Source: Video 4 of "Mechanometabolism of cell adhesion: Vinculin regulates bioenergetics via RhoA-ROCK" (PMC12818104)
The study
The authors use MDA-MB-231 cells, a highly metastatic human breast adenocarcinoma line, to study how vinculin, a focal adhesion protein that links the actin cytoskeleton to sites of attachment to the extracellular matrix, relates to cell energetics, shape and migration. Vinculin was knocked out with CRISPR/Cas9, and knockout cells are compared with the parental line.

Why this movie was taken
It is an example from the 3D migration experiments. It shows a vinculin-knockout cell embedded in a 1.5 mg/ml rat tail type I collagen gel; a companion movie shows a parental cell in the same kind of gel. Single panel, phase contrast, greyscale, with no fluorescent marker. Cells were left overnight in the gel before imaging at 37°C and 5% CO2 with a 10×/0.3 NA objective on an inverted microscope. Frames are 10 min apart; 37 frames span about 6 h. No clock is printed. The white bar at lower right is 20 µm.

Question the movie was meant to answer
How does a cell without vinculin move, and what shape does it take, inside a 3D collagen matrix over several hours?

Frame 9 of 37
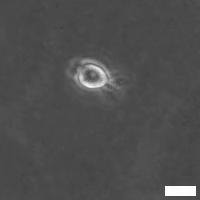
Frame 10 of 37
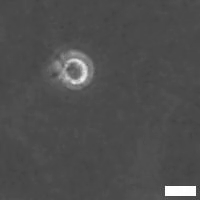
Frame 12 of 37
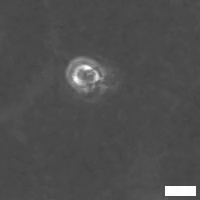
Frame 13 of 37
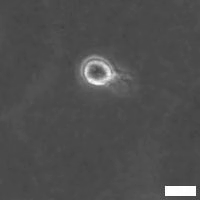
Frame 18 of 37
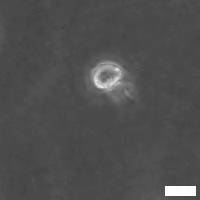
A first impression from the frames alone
Large body steps coincide with loss of an opposing front, so the cell may travel by stored-tension recoil. Seen: the body moves little while two fronts coexist (frames 11, 24, 26), then shifts about 7-12 µm within one 10 min interval as one front disappears (frames 10, 12, 25, 27). The trailing side is smooth and without a tail each time. Established: vinculin reinforces the talin-actin link under load. Inference: without vinculin, grips may fail all at once under actomyosin tension, and the remaining or newer front wins because the other slips. Reversals would then come from adhesion failure and not from steering. The same pattern would arise if a new front simply pulled harder, and the order within each interval is hidden.

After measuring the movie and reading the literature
Crawling cancer cell jumps when one grip goes
In one cancer cell lacking vinculin, the three biggest jumps out of 36 each came as one of two opposing arms disappeared, but other sizeable jumps did not, a normal cell sometimes did the same, and the movie is too slow to show whether a failing grip caused any of them.

The tests that would decide this, namely whether a front detaches before the body moves, whether the collagen is released from strain, and whether many cells behave alike, cannot be run on these files. Frames are 10 minutes apart, there is one knockout cell in 3D, and there are no beads. What follows is an association in one cell.

A vinculin-knockout breast cancer cell in collagen goes back and forth: 147 µm of path for 24 µm net. Its three largest steps of 36 (12.3, 11.7 and 10.5 µm) are, by eye, the steps in which one of two opposed fronts disappears. The third depends on the coding: its two fronts are only about 90° apart. Automatic coding gave larger loss steps in 11 of 11 usable settings, with 2 to 7 losses each and p up to 0.09; two other trackers agreed. These are re-reads of the same cell.

Much counts against a general rule. Three of six losses gave steps of only 3.3 to 5.4 µm. Six of the nine largest steps were not losses. The body moved 5.6 to 8.1 µm into six of ten frames that had two fronts, so it is not regularly held still. Large steps do point at the front seen afterward (mean cosine 0.64, against 0.04 for the front before), but this is partly built in and is not seen in the other two measured cells.

One detail bears on tension. A dark speck stayed near the tip of the front lost after frame 25 and moved 4.4 µm away from the departing cell before stopping. Relaxing matrix could do this. But it is one event, most of the drift came after the jump, and texture beside it moved only 0 to 2 px. Debris or a moving fragment is not excluded.

A role for vinculin is not shown. I repeated the parental 3D test after the first tracker slipped: no association at a 4 µm threshold (7 losses, p about 0.65), but one at 6 µm (4 losses, p about 0.015). That cell also released a tail and moved toward its other front once. The 2D knockout was not significant (p = 0.22).

The source paper reports lower persistence and speed in 3D and frequent protrusions, without step analysis in what I read. The nearest opened result is slingshot migration, recoil after trailing adhesion failure, seen also in collagen. The remaining new part is small: a possible example in one cell without vinculin.

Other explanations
1. Recoil after abrupt adhesion failure (the first reader's idea): about 25% for the 25→27 event, about 10% as the general way of travel. For: speck left and drifting outward, 1 event. Against: drift mostly after the jump, no clear shift of nearby texture; large steps without a loss. Needed test, bead or reflection imaging at seconds: not available.
2. New front pulls harder and the old one is withdrawn: not separable from 1 at this rate; included in the best explanation. For: 12→13 and 35→36 without loss.
3. Bleb or contractile displacement without grip: about 25% for some steps. For: most knockout cells bleb in 2D and it is ROCK-dependent (Fig. 3). Against: dark pointed fronts and a residue. Not measured in 3D.
4. Measurement coupling, focus and z: moving toward a side hides that front, and body centre depends on shape. Inflates the association by an unknown amount; the biggest steps are visible by eye.
5. Vinculin-specific grip failure: about 5% that this movie demonstrates it. Against: a parental cell shows the association at one threshold (4 losses) and a tail release. No rescue movie.
6. Speck is debris or a moving cell fragment: about 40%.

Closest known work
PMC6414652 (opened): slingshot migration. Same: cell stalls while stretching matrix, trailing adhesion fails, body jumps, remnants stay in the matrix; seen in 3T3 cells in 1.0 mg/ml rat tail collagen and in other contractile cell types in fibre matrices, MDA-MB-231 included in the stiffness screen. Differs: deformation measured there, vinculin present in remnants, no vinculin loss. What is left as new: at most that jumps with loss of an opposed front, and once a residue drifting away, can occur in one cell lacking vinculin.
PMC12818104 (source, opened): loss of persistence, no step mechanics.
PMC6853323 (opened at matching passages): MDA-MB-231 in collagen, no recoil in those passages.
PMC6345402, PMC7136340 (motor-clutch) and PMC10729874 (microtracks): abstracts from search only, not opened.

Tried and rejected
Stage drift as the cause of the steps (1-2 px against 8-19 px). Strain from background texture: only 0-2 px in well-matched patches, against recoil, though texture is poor. Following the second speck: merges with the cell. Parental control: first tracker slipped; repeated with a smoothed-mask tracker, result depends on threshold. A check's scale was wrong and was replaced in a check.

